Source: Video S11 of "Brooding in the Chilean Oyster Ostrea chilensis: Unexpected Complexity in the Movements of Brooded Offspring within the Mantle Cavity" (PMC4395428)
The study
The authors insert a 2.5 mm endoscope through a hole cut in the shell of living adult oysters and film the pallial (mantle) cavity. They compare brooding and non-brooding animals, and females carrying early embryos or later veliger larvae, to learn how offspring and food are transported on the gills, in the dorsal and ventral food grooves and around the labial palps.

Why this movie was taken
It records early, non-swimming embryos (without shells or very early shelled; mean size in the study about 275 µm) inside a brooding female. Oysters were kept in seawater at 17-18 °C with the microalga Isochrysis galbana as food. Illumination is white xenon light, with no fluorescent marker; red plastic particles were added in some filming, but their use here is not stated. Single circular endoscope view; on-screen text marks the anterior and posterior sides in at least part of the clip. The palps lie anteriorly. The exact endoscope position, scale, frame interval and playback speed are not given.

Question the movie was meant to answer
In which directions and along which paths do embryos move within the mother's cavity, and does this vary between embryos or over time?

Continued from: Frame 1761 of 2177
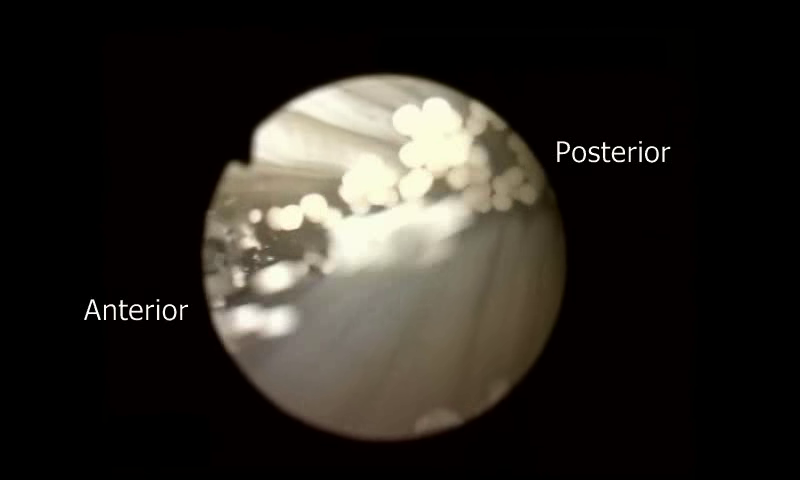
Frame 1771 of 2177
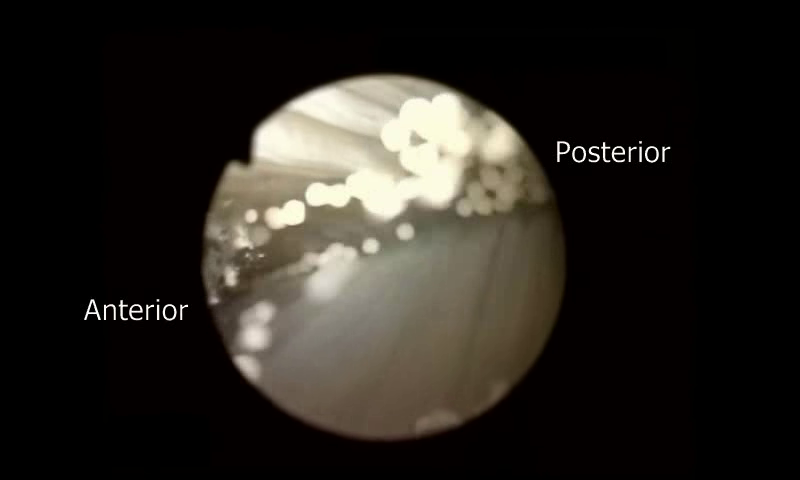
The counter-current's pulse passes quickly, while the dorsal groove keeps its own file of embryos. The smeared band along the groove's edge first breaks into separate blurred embryos, some farther posterior over the lamella's margin, and then clears. If these belong to one burst, the flow carried them posteriorly within moments. More embryos remain over the lamella near the palp end, so return from the anterior probably continues, though their release is still unseen.

As the burst clears, the groove again shows a small anterior group with two spaced embryos behind it. The pulse did not strip them out, probably because groove cilia or slow water near the surface shield them.

Over the plicae, the middle cluster spreads into a nearly continuous chain joining the posterior mass to the anterior file, whose leading embryos barely move. Returning embryos may have thickened this chain, but none can be traced into it.

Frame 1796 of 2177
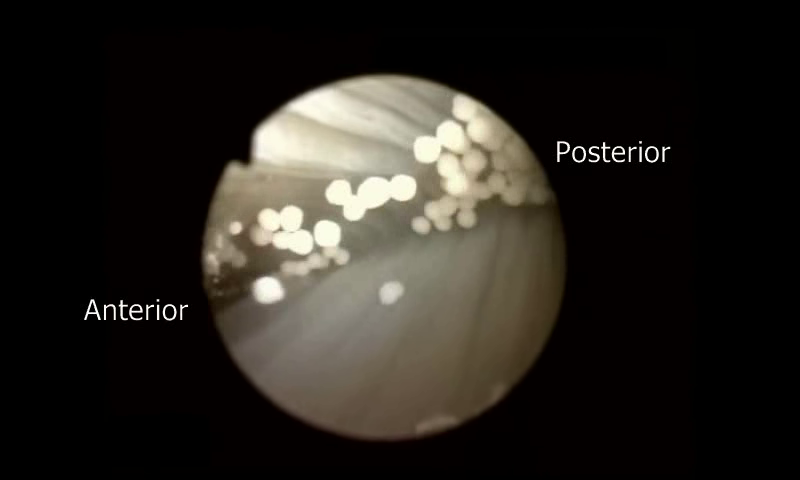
The female's two routes diverge clearly again: her dorsal groove carries a spaced file toward the palps while the counter-current takes embryos the other way beside it. The rearmost of the two spaced embryos in the groove advances step by step and closes up on the anterior group. Behind it, the lower edge of the posterior mass creeps anteriorly, so the mass is probably beginning to refill the gap.

Over the lamella's margin, blurred embryos appear farther posterior and soon leave view, probably the tail of the last pulse carried in faster water. Another embryo shifts posteriorly more slowly and then stalls, while a bright one near the palp end stays almost in place, so the return flow is uneven or weakening.

The chain over the plicae breaks into small, rearranging clusters, so the link I described was brief and any mucus binding is loose. The final stillness again probably reflects an edited freeze.

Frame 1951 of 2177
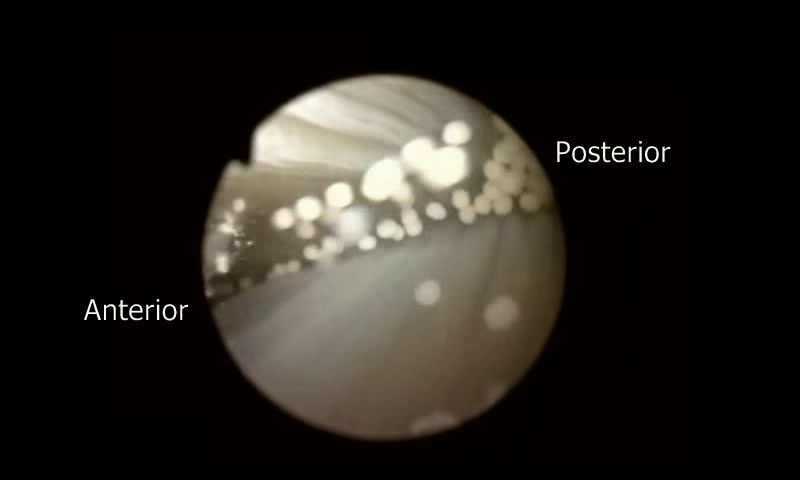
The female's dorsal groove refills from the posterior mass, then nearly stalls while another batch of embryos returns over the plicae. Embryos from the mass's lower edge string out singly, advance about one embryo width every eight frames, close the gap and form a nearly continuous file that narrows toward the palps. This confirms the refilling I suspected and fits groove cilia drawing embryos from the loosened mass.

Above the file, a dim group gathers near the ragged anterior tissue, becomes a bright band and shifts steadily posteriorly until it joins the posterior clump; a further stream follows as a chain. That order can be followed from end to end, so counter-current return explains it better than embryos backing up from the groove. As the band passes, the middle of the groove file hardly advances, perhaps because the stronger current or crowding opposes its cilia. Release from the palps remains unseen.

Over the lamella, one embryo drifts slowly away from the groove, dimming as it probably recedes, and is then carried quickly posteriorly. A second enters from the palp end and crosses the same way. The return flow there is slow between pulses and fast during them.

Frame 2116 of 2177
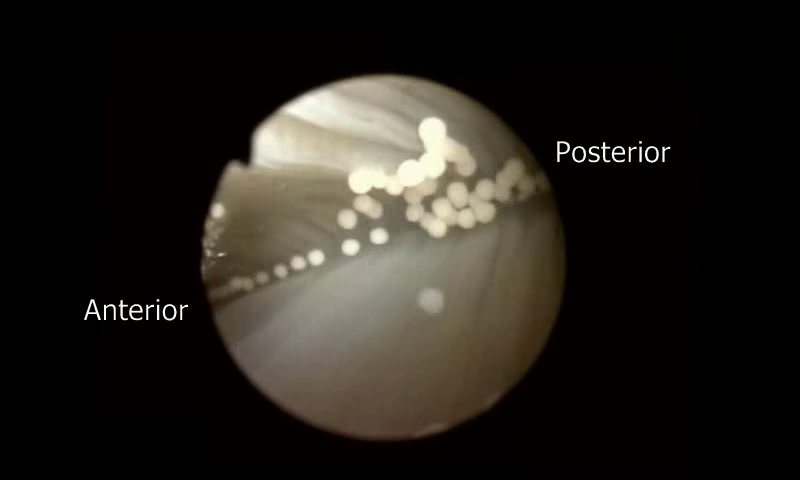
The female completes another cycle of return while her dorsal groove keeps exporting embryos toward the palps. The counter-current first sweeps the bright band posteriorly off the plicae, leaving them almost bare and the posterior mass smaller. A new string then appears near the palp end, moves posteriorly and bunches above the mass, which rebuilds. A trailing trio moves the same way before the anterior plicae clear again, so return comes in batches, though release from the palps remains unseen.

Below, a cluster in the groove creeps anteriorly and draws out into an evenly spaced single file, trailing from the mass's lower edge. Opposite motion beside a nearly still gill again fits groove cilia working beneath a separate water current. Because returned embryos gather at the mass that feeds the groove, recirculation now looks more likely, but no embryo is traced around the loop.

The bright clump finally slows, probably through crowding, mucus or weaker flow. One embryo over the lamella drifts posteriorly only slightly, so the return remains uneven.

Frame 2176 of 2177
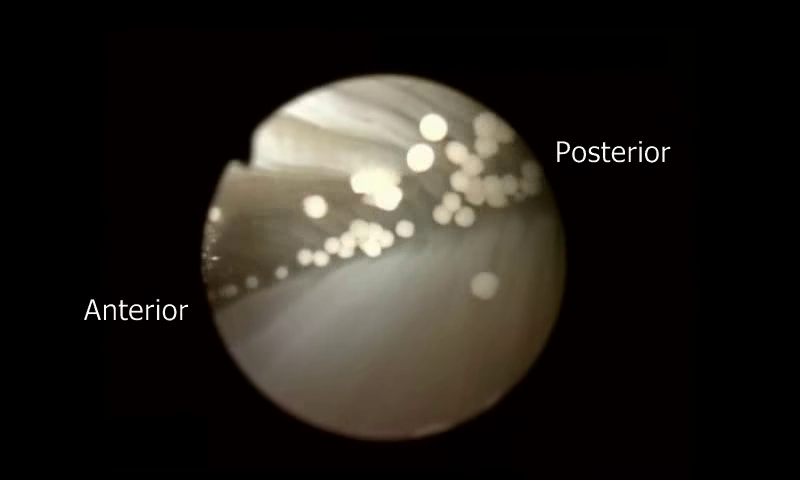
The female's two opposing currents pull the gathered embryos apart. The mass's lower edge loosens, drops toward the groove and creeps steadily anteriorly as a group of about a dozen, bringing its front up behind the single file. A gap opens behind it as the upper embryos shift posteriorly and spread over the plicae. Groove cilia probably grip only the lowest embryos while the counter-current sweeps those above. The groove can therefore take in a whole batch, not just the single embryos I described earlier.

Meanwhile, embryos appear near the palp end and move quickly posteriorly to the bright clump, where they slow, probably through crowding or mucus. Over the lamella, one embryo barely moves, steps posteriorly, then slows; the groove group keeps its pace, so the step probably reflects a local flow pulse.

The movie thus shows anterior travel in the groove and uneven posterior return outside it. A closed loop remains likely but untraced, and release from the palps unseen.

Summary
The brooding oyster moves non-swimming embryos along two opposing routes beside a nearly still gill. Cilia in her dorsal groove probably drive the anterior route, while a water current probably carries embryos posteriorly outside it. Times are frame numbers because the frame interval is unknown.

Return comes first: between frames 1 and 126 a train of embryos emerges at the palp end and travels posteriorly along the groove's edge. From about 171 a deeper row creeps anteriorly beneath it, and by 256 two tiers move in opposite directions. The groove's front backs away from the palp end at 345–371, a surge refills it by 396, and returning embryos pile into a mound by 486. After a burst at about 550–625, the crowd creeps anteriorly until 766. From then on the groove carries a spaced file anteriorly, while bursts from the palp end build clumps over the plicae (845–1311), and again around 1377–1436, 1517–1711, 1757–1785, 1830–1993 and 2005–2116. The posterior mass built by this return also feeds the groove, singly by 1761 and as a group of about a dozen by 2176. Some embryos therefore probably recirculate.

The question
The movie answers partly: clearly for direction, incompletely for whole paths. Embryos in the groove travel anteriorly toward the palps, by about one embryo width every seven or eight frames when fastest (766–1036, 1326–1370, 1796–1870, 2030–2176), but almost stall at other times (about 1880–1990). Embryos above the groove and over the plicae travel mainly posteriorly throughout, with a few exceptions (629–766). Over the lamella they drift posteriorly in pulses, stop, or briefly slip anteriorly (1329–1361). Routes therefore differ between embryos at the same moment and vary over time. The picture is briefly repeated about every sixty frames and then catches up, so it does not explain the longer pauses. Release from the palps, arrival at the inhalant area and a complete circuit are not shown. Without a flow tracer here, the counter-current rests on embryo motion and the authors' label. Labels in sister movies fit the wider route: passive red particles move along the dorsal groove (S5 Video), and palps release embryos (S12 Video).

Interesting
1. The posterior mass may be a sorting point: returned embryos gather there, its lower edge enters the groove, and its upper embryos move posteriorly (2116–2176). Height above the cilia could decide an embryo's route. I am moderately confident. Two-view filming of individually marked embryos, with tracer beads, would test this.

2. Return comes in bursts, and the groove sometimes slows or backs up as they pass (345–371, 1880–1990) but at other times keeps moving (1191–1311). The female may release embryos or drive water intermittently, perhaps through palp, mantle or valve movements. I am confident of the bursts, less so of their effect on the groove, and not of their cause. Filming at the palps with valve-gape recording could link them. Dopamine slows lateral gill cilia in the oyster Crassostrea virginica [PMC4968879]; if it does so here, it would test a ciliary contribution.

3. Embryos clump, yet the clumps loosen and rearrange (1191–1311, 1771–1796). Weak mucus binding could keep the brood together while letting the groove draw embryos off. My confidence is low, since crowding might suffice. Alcian blue staining of sampled clumps, and comparing their cohesion before and after mucolytic treatment, would separate these explanations.

